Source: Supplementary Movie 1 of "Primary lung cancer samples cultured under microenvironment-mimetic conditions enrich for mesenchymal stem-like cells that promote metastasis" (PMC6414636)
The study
The authors dissociate lung tumour resections (non-small cell lung carcinoma) from untreated patients into single cells and grow them in different culture conditions. Their lung-like system, called 3DH, combines extracellular matrix laid down by IMR90 human fetal lung fibroblasts with 5% oxygen; ordinary plastic in 20% oxygen is the comparison.

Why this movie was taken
The early cultures held cells of several shapes, and the movie is cited where the authors discuss some of these cell types after passaging in 3DH. It appears to be transmitted-light (probably phase contrast) imaging in a single panel, with no fluorescent marker. The supplied caption says only "supplementary movie 1", so the patient sample, cell type, passage, magnification and whether the cells were attached or floating are not known. There are 202 frames; no clock or scale bar is visible in the first and last frames, and the frame interval is not stated.

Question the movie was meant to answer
What do these passaged cells look like and do over time, and is there any visible sign of cell polarity or not?

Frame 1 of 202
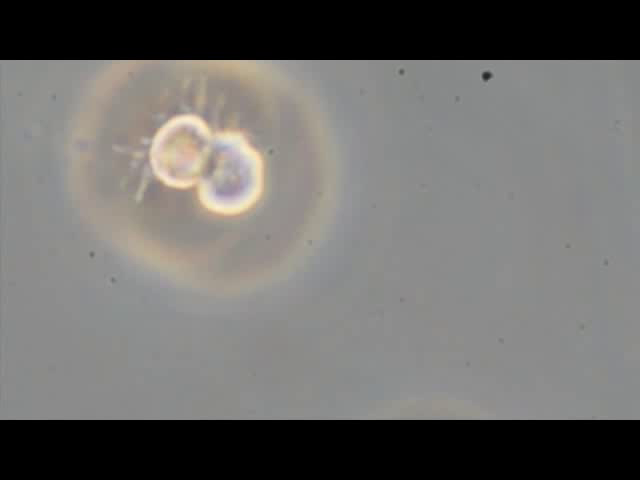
Two rounded cells from a passaged lung tumour culture are pressed together here, and the left one, probably its partner too, carries fine hair-like projections. Tumour resections yield mixed populations: carcinoma cells, fibroblasts, immune cells and normal airway epithelium. In intact airway, multiciliated cells grow hundreds of motile cilia from basal bodies docked at the apical membrane, and dynein-driven beating moves mucus. Tight junctions and matrix contact help keep that apical face distinct from the basal one. The 3DH system supplies fibroblast-laid matrix and low oxygen; the question is whether cells kept this way show such asymmetry.

At this moment both cells are compact, with bright phase edges, no spread lamella and a flattened contact between them, so they are loosely attached or floating. They may be an adhering pair or recent daughters; one frame cannot say. The projections are confined to the outer left and upper side of the pair, with none visible along the lower right, which hints at a polarised surface. Their length, up to about half a cell diameter, suits cilia, but filopodia or retraction fibres could look similar. Rhythmic beating would favour cilia; slow extension or stillness would argue against active ones. The wide ring around the pair is probably an optical halo, not a cell boundary.

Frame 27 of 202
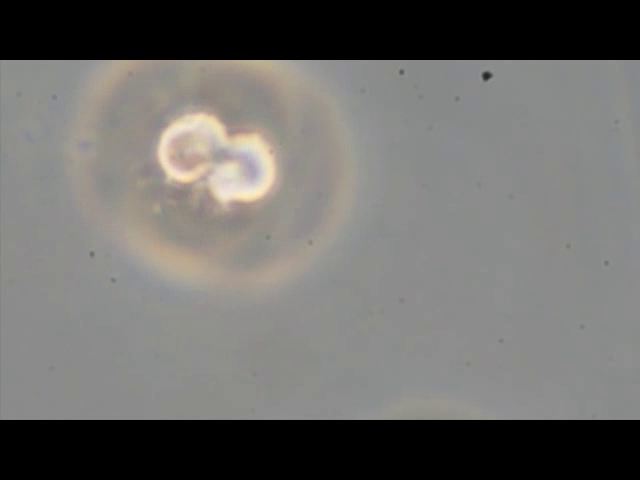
The pair appears to roll as one unit while the two cells stay joined, turning its projection-bearing surfaces through the focal plane. The right cell's knobbly, hair-topped upper edge smooths out by about frame 10, as the projections above the left cell shorten and fade; from about frame 21 a bright lobe forms on the right cell's lower side, next to the junction. The contact persists and the pair's long axis tilts only slightly, so a turn roughly about that axis fits better than structures retracting and regrowing elsewhere, though a bleb is not excluded.

A tuft at the left cell's outer lower side stays active throughout. It bunches brightly at about frames 8, 14, 20 and 25 to 26, loosening in between. A rhythm of about six frames suits bending cilia better than filopodia, although single strokes are not resolved. Ciliated airway spheroids are known to spin around their own axis through ciliary movement (PMC5364668). That is probably the engine here, but medium flow could also roll a loose pair. If it is a roll, the one-sidedness belongs to the cells, supporting retained polarity.

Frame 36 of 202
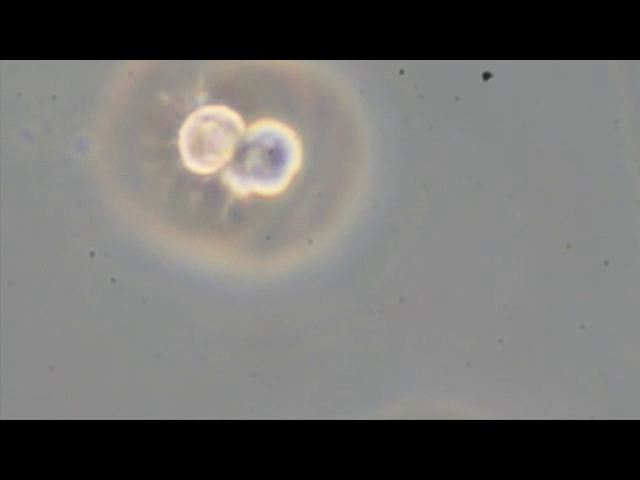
The pair is now travelling as well as turning, probably driven by its own projections. It shifts about a third of a cell diameter toward its bare right-hand end while the neighbouring halo at the lower edge barely moves, which argues against stage drift or flow sweeping the whole field. The projections sit on the opposite, trailing side, where beating cilia could push fluid backward and the cells forward. Local currents remain possible.

Projections reappear above the left cell by frame 29, and by frame 36 they fan from its top, around its outer side, to below the junction. Their outlines differ between neighbouring frames, as moving cilia would, but no single stroke can be followed. Seeing both sides together shows that the fringe is broader than a patch that simply rolls from top to bottom; tilt or focus hides parts of it.

The right cell's lobe broadens into a bright lower shoulder with fine strands beneath it at frames 33 to 36, while its pale patch moves to mid-face inside a darker zone. Lobe and strands sharing one side suggest a specialised pole. Its outer face still looks bare, so the asymmetry persists.

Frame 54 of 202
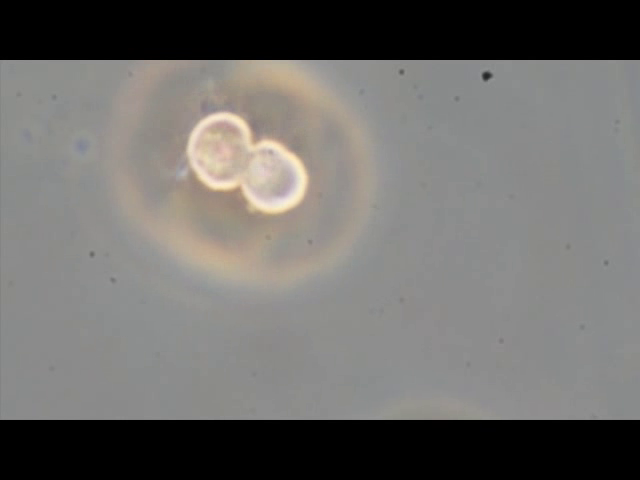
The joined cells keep turning, and the right cell's lobe now rolls out of profile. Still distinct at frame 39, it merges into a smooth outline by about frame 45 as paleness spreads across the face and leaves a dark crescent toward the bare end. A roll carrying the lower surface across the face would do this, though lobe retraction or a focus change could contribute.

Projections below the pair become unresolved by about frame 45, leaving them above and beside the left cell, with a clearer tuft at its outer lower side at frames 51 to 54. The upper strands close into a bright tip at frame 37 and loosen again, which suits flexible cilia. A small knob also appears beneath the right cell, too short to identify.

Movement toward the bare end stalls after frame 45; the pair then shifts downward, away from the upper projections, and its axis tilts further. A reoriented ciliary thrust would probably do this, but currents remain possible. The right cell's outer end stays bare, so the asymmetry survives the turn.

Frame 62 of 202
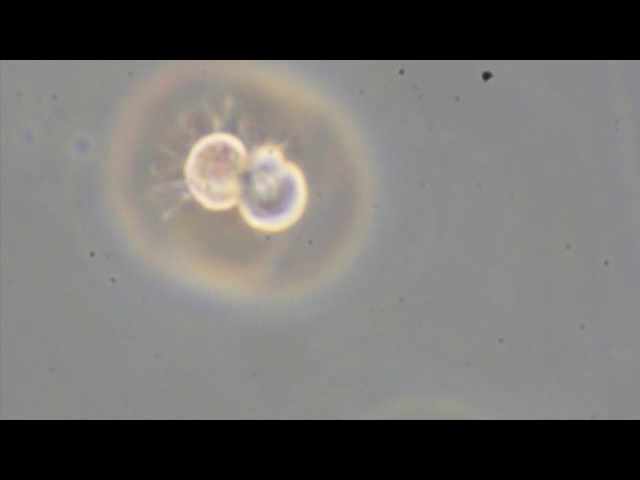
The right cell now shows that it too has a specialised side. A lobe rises from its upper edge between frames 54 and 55, then stands out in profile, with short fine projections on its crest by frame 62. The knob beneath this cell disappears by about frame 57. Around frames 27 to 36 a lobe and projections shared the lower side, so finding both on the upper side now fits a roll carrying them together, and weakens a lobe retracting and a new bleb forming by chance. This suggests a bulging apical pole, though a persistent bleb is possible.

The left cell's projections open into a wide fan over its upper and outer surfaces. Its outer lower tuft hugs the surface at frame 54, then stands out as one long, straight strand from 55 to 57 and splays by 60 to 62. Such fast unfolding suits flexible, beating cilia, though a full stroke cannot be followed. The pair moves unevenly downward by about a quarter of a cell diameter, away from the fringe, probably under ciliary thrust. With both bare surfaces facing the opposite side, the two cells' polarities look roughly aligned.

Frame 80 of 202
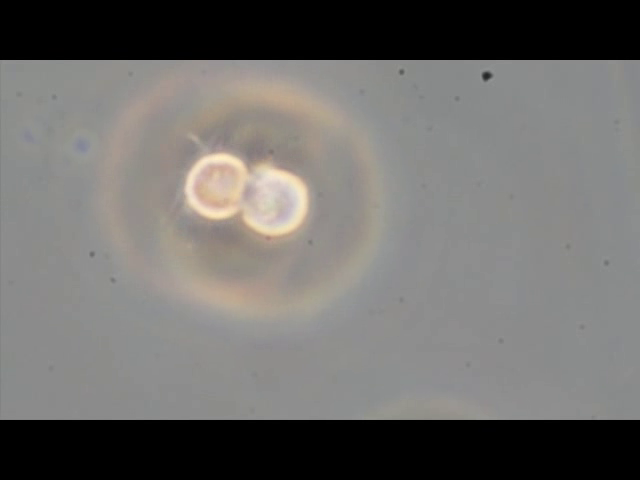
The pair keeps turning as a joined unit, apparently carrying its fringed surfaces out of profile. The right cell's lobe, prominent through frame 68, sinks into a nearly round outline by frame 80 while paleness spreads over its face. The left cell's outline becomes shorter and rounder at the same time. A roll swinging these specialised poles toward or away from the viewer would explain both, though lobe retraction or refocusing could contribute.

The left cell's outer lower tuft now moves rhythmically. It bunches brightly close to the surface at about frame 71, its bright tip moves outward through 74, and the sequence repeats from about 77 to 79. A cycle of about six frames is what beating cilia would give and is hard to explain with stiff filopodia, although the shape of a single stroke is not resolved. By frame 80 few projections remain resolved, probably from tilt or focus. The left cell moves downward more than its partner, levelling the pair. The right cell's outer and lower surfaces remain bare, preserving the visible asymmetry.

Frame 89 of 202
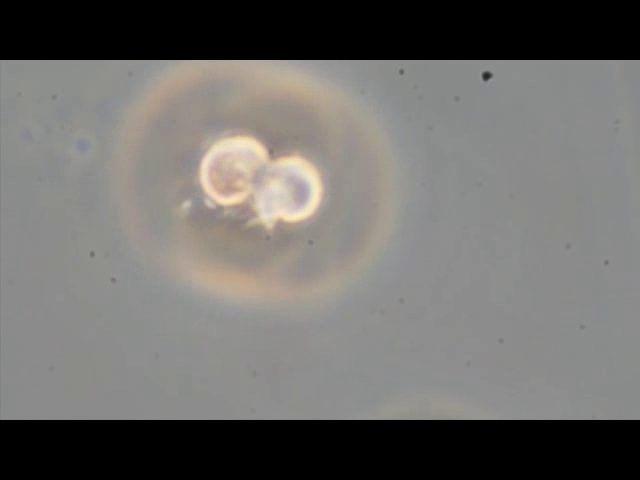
The pair probably turns its ciliated-looking poles downward, and its travel reverses with them. The left cell's upper projections fade after frame 81, and others resolve beneath it by frames 85 to 89. There the tuft's bright bunch appears at about frame 84, moves outward by 85, and bright bunches return at 89, keeping the beat-like rhythm of about six frames. The right cell's pale face shifts toward the lower junction, emerging in profile as a lobe with a bright tuft at frame 89, while the bare side darkens into a crescent. This third linked appearance of lobe and projections makes independent blebbing less likely. The turn could complete a revolution or rock back, since transmitted light cannot show whether the pole crossed the near or far face.

With more of the fringe now below, the pair moves upward and toward its bare end, about a third of a cell diameter, mostly in a short burst after frame 87. Moving away from the projections in both orientations strengthens ciliary thrust over a steady current, though the link between a given stroke and a push is not resolved.

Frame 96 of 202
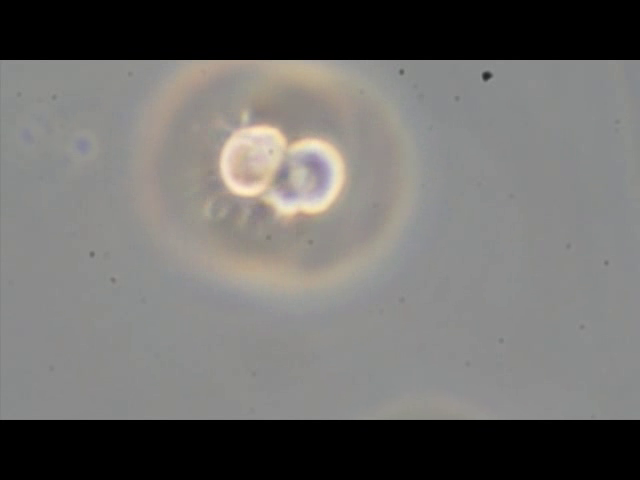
The left cell now shows projections on both its upper and lower sides, so the fringe probably wraps around its outer pole. Upper ones return as faint strands by frame 94 and become distinct by frame 96, while those below pass from bright dots to curved strands and loops. Dots may be bent cilia seen end-on, though loose particles could mimic them; the shape changes suit flexible, beating cilia, without a followable stroke. This corrects my last note: the fringe had not simply swung below, and tilt or focus probably hid its upper part.

The right cell's pointed lobe flattens into a broad lower shoulder, as its pale patch contracts toward mid-face and a darker zone surrounds it. Another tilt could do this, but refocusing or lobe retraction could contribute.

The pair edges forward, falls back by frame 93, then advances about a third of a cell diameter toward its bare end and upward. Upper projections now lie on the side it is moving toward, weakening the simple "away from the fringe" rule; uneven thrust across a broad pole is more likely. The right cell's outer end remains bare.

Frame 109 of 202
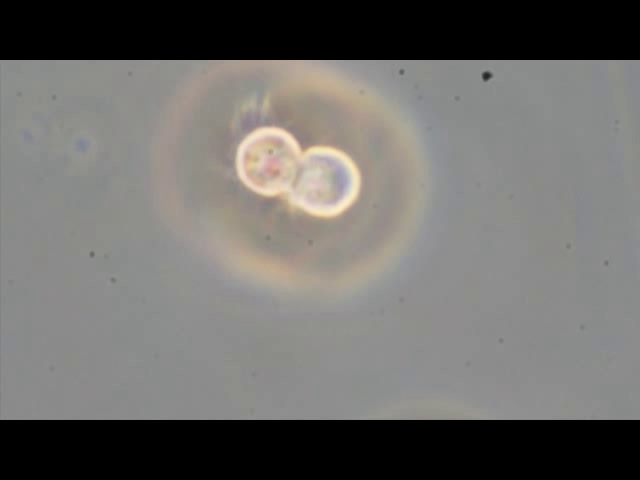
The joined cells probably tilt their specialised poles out of profile again. The right cell's lower shoulder shrinks from about frame 103 and is nearly gone by frame 109, while its pale patch widens over the face and leaves a dark crescent only at the bare outer end. The left cell rounds at the same time, and refractile granules, probably vesicles, sharpen inside it. A focus change or lobe retraction could contribute. The waist between the cells looks deeper, but their centres stay about equally far apart, so this is probably rounder outlines rather than separation.

The left cell's lower projections dissolve after about frame 100. Its upper ones bend and regroup, then stand at frame 109 as a nearly parallel brush. That ordered row suits cilia better than irregular retraction fibres, though no stroke can be followed.

The pair creeps about a quarter of a cell diameter toward its bare end, wobbling up and down, probably under uneven ciliary thrust. The bare end still lacks projections, so the asymmetry persists.

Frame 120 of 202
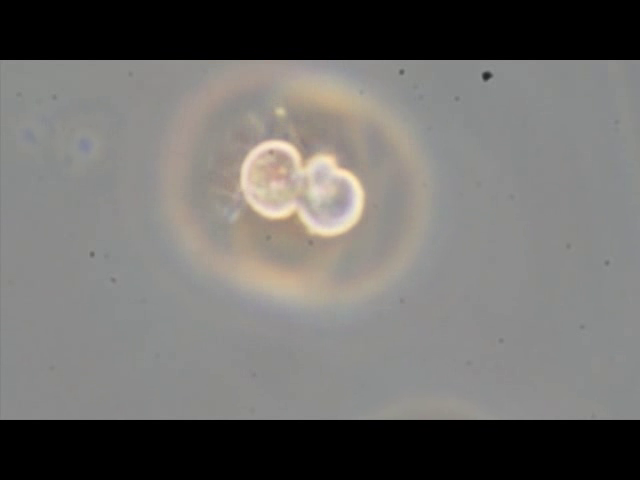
The pair has probably swung its specialised poles back to the upper side, repeating the sequence seen around frames 54 to 62. The right cell stays nearly round until frame 113, gains an upper shoulder by 115 to 118, then shows a distinct, notched lobe beside the junction at frame 120. Its pale patch follows toward the lobe, the dark bare zone spreads over the lower outer side, and a small knob returns beneath it, as it did before the earlier lobe. The lobe has now appeared below, above, below and above at roughly 30-frame intervals; that regularity suits a permanent pole on a turning or rocking cell better than chance blebbing, though the abrupt bulge keeps blebbing possible.

The left cell lengthens slightly while its ordered brush breaks into faint strands, and an outer lower tuft appears, weakens and returns, as beating cilia might. Both cells drift downward by about a quarter of a diameter, away from the upper strands, probably under ciliary thrust. Polarity still looks aligned.

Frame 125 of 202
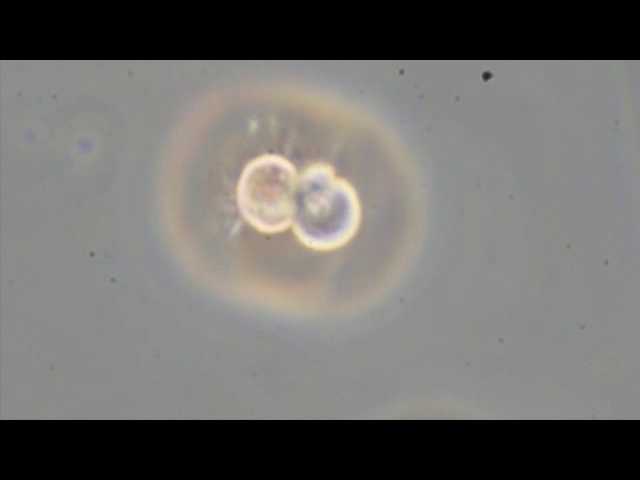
The pair holds its specialised poles in profile on the upper side, and both cells now show projections there, the clearest sign yet that their polarities are aligned. Fine strands stand above the right cell's lobe at frame 121, its crest comes to a brief point at 124, and strands are resolved again at 125, while that cell's outer and lower faces stay bare. Its pale patch draws up beneath the lobe as the dark zone broadens, so the roll probably continues slightly.

The left cell's outer lower tuft straightens into one long strand at frames 122 to 123, thickens at its base, then becomes a short, loose tuft at 125. Its upper strands loop, converge and separate over the same frames. Bundling and splaying this fast suits flexible cilia, though tilt contributes and no stroke can be followed.

The cells sink about a fifth of a diameter past stationary specks, away from the projections, with a small rebound at frame 123. Uneven ciliary thrust probably explains this; a local current is not excluded.

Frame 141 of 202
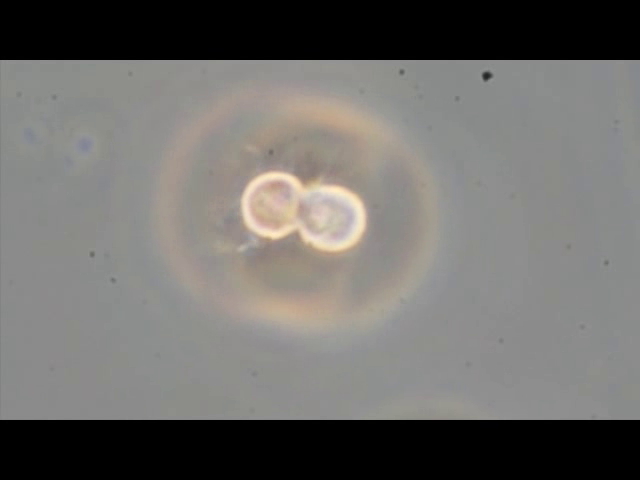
The joined cells are probably rolling their specialised poles out of profile again, repeating the sequence of frames 62 to 80 about 60 frames later. The right cell's lobe broadens and sinks from frame 128, is a low bump by 138 and is almost gone at 141, while its pale patch spreads across the face and displaces the dark zone. The left cell rounds as well. This cell's strands outlast most of the lobe, standing clearly above it at 136 before shrinking to short remnants near the junction. That ties projections to the right cell's pole, but a ciliated lobe flattening in place would look similar.

The left cell's outer lower tuft splays, curls, clumps away from the surface at 136, nearly vanishes at 138 and returns as a bent strand. Flexible cilia fit, though no stroke is followable and adherent mucus or debris could contribute to the clump.

The left cell sinks about a fifth of a diameter, with a rebound at 138, while its partner sinks less, levelling the pair. The right cell's outer end remains bare.

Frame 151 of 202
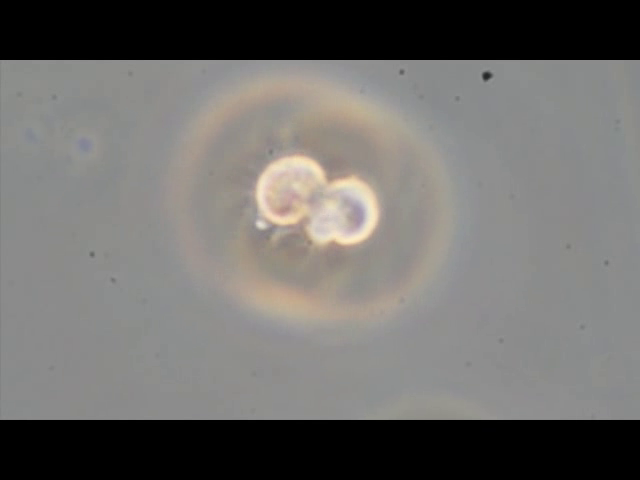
The pair has carried its specialised poles back to the lower side, as the repeating turn predicted. The right cell stays smooth until about frame 146, while its pale patch retreats toward the lower junction and a dark crescent grows at its bare outer end. A shoulder then forms at 148, comes to a point at 149 and stands out as a lobe at 151. The lobe has now appeared below near frames 27, 89 and 151 and above near 62 and 120, so one cycle takes just over 60 frames. That spacing favours a fixed pole on a turning or rocking body over repeated blebbing.

The left cell's lower tuft fades by 143, then cycles again: a bright bunch lies at the surface at about 145, its tip moves outward by 147 to 148, a bent strand follows at 149, and a second bright bunch meets the surface at 150 to 151. This return after five to six frames suits bunched, beating cilia better than passive mucus or debris, though mucus could ride on them.

The left cell advances about 0.3 diameter upward and toward the bare end and its partner about 0.2, so the axis steepens. Uneven ciliary thrust probably drives this, and the bare end still lacks projections.

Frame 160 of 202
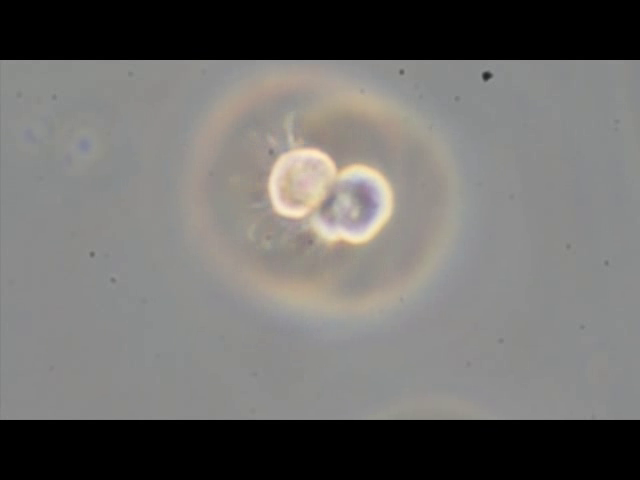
The joined cells probably tilt again, repeating the steps of frames 89 to 96 about 60 frames later, which supports a recurring turn over random shape change. The right cell's pale patch withdraws abruptly from the lower lobe by frame 153 and settles mid-face inside a widening dark zone, while the lobe sinks into a shoulder by 160. Refocusing or lobe retraction could contribute. Projections stand out beneath that shoulder at 157, again placing them on this cell's lobed pole, while its outer end stays bare.

The left cell's upper strands return faintly at 153 and are distinct by 157, alongside curved, changing strands below, so its fringe again spans both sides. The bright dot moves off this cell's surface between 151 and 153, hangs nearly still as the cell advances, and is lost by 156, when curved strands occupy the same side. Similar dots moved outward from the same tuft around frames 71 to 74 and 145 to 148, so this is probably a bunched cilia tip at the outer end of its swing; mucus or debris pushed off by the cilia is possible.

The pair creeps about a fifth of a diameter upward and toward its bare end, with a small rebound at 157, probably under uneven ciliary thrust.

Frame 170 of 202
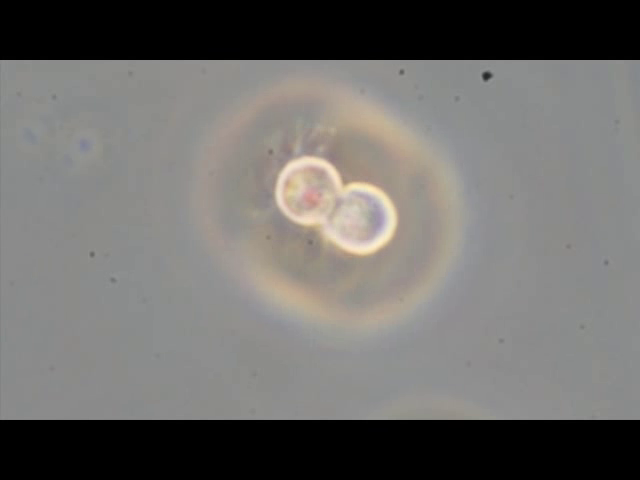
The joined cells are probably tilting their specialised poles out of profile, repeating frames 96 to 109 about 60 frames later. The right cell's lower shoulder shrinks but persists through 168, then almost vanishes by 170 as its pale patch spreads and leaves a dark crescent at the bare outer end. The left cell rounds and its internal granules sharpen, also as before. A focus change or lobe retraction could contribute, but the shared timing in both cells favours a turn of the whole pair.

The left cell's lower strands loosen and fade, with a weak return at 165. Its upper strands gather at a bright tip at 162 and again at 168, separating between, then stand as a parallel brush at 170, much as at 109. The six-frame spacing matches the rhythm of the lower tuft earlier, so beating cilia bunching once per cycle is the likely cause; mucus at the tips is possible but not needed. The frames are too widely spaced to show the shape of one stroke.

The pair sinks slightly, the right cell by about a fifth of a diameter and its partner less, so the axis steepens. Uneven ciliary thrust probably contributes, and the asymmetry persists.

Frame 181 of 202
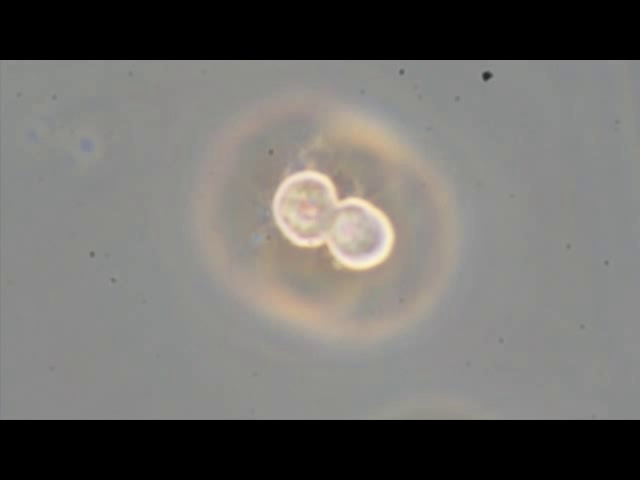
The joined cells have probably begun swinging their specialised poles back to the upper side, on the schedule of the last cycle. Fine strands stand above the right cell beside the junction at frame 181, where no distinct lobe has formed yet. One full cycle earlier, around frames 117 to 118, this cell likewise had only a slight shoulder, so the pole is not late. The small knob that accompanied earlier upward turns returns beneath it from about frame 175, which suits a fixed surface feature on a turning body. The dark crescent thins, but the outer end stays bare.

The left cell's upper brush closes around a bright tip at 174 to 175, loosens by 177, and shows a bright tip again at about 180 before becoming a kinked strand at 181; its outer lower tuft sharpens. With the tips at 162 and 168, this continues a rhythm of six to seven frames, as expected of beating cilia rather than strands snagging mucus at random.

After a brief rise at 172, the pair sinks unevenly, ending about a quarter of a diameter lower, away from the upper strands, probably under ciliary thrust.

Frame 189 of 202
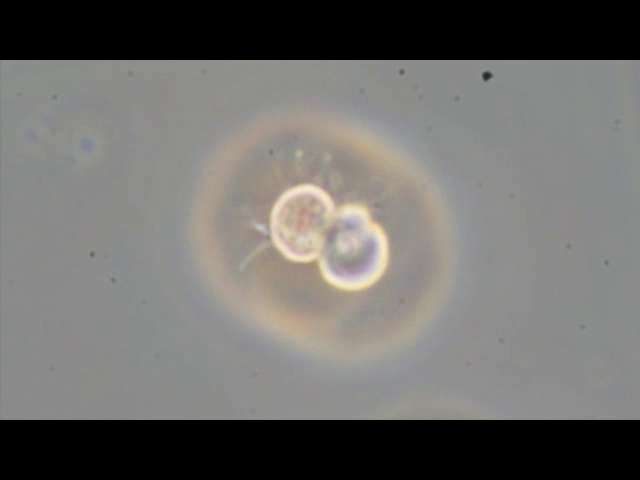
The pair has now brought its specialised poles back to the upper side, completing the turn that was only hinted at in frame 181. The right cell gains a shoulder by frame 182, which becomes a notched lobe by 189 with fine strands radiating from its crest. Its pale patch follows toward the lobe, the dark bare zone spreads below, and the knob beneath fades after about 184. The same sequence began near frames 55 and 119, so the lobe returns on time every 63 to 64 frames. Such regularity favours a fixed pole on a turning or rocking body over chance blebbing.

The left cell's outer lower tuft hugs the surface at 184 to 185, extends by 186, then splays around one long strand, much as it unfolded at frames 54 to 57. Above it, paired bright dots appear, vanish and return, probably bent or bunched cilia tips, though mucus is possible; single strokes are not resolved.

Both cells sink about a fifth of a diameter away from the fringes, probably under ciliary thrust, with their polarities still aligned.

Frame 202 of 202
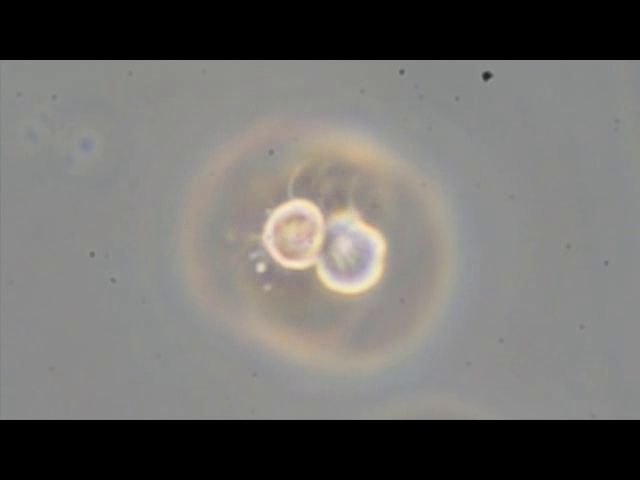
The joined cells are probably rolling their specialised poles out of profile again, as around frames 62 to 80 and 125 to 141. The right cell's lobe stays notched through frame 193, then sinks to a low shoulder with a small peak by 202, while its pale patch spreads and the dark zone thins. The left cell rounds and sinks about a fifth of a diameter, its partner less, levelling the pair. Across three cycles the left cell's views have recurred in the same order and not in reverse, which favours continued turning in one sense over rocking. Lobe flattening or refocusing could contribute.

Strands still stand above the right cell at 195 and 200 as the lobe shrinks. The left cell's upper strands straighten, lean and curl, while its outer lower tuft splays, bends and becomes bright dots, probably bent or bunched cilia tips.

The movie ends with a visible structural asymmetry intact: projections on aligned poles, bare opposite faces. These are probably multiciliated airway epithelial cells; the fringe's recurring six-frame rhythm supports that. Without a time base, resolved strokes or molecular markers, ciliary identity and apical-basal polarity remain inferred, and malignancy cannot be judged.

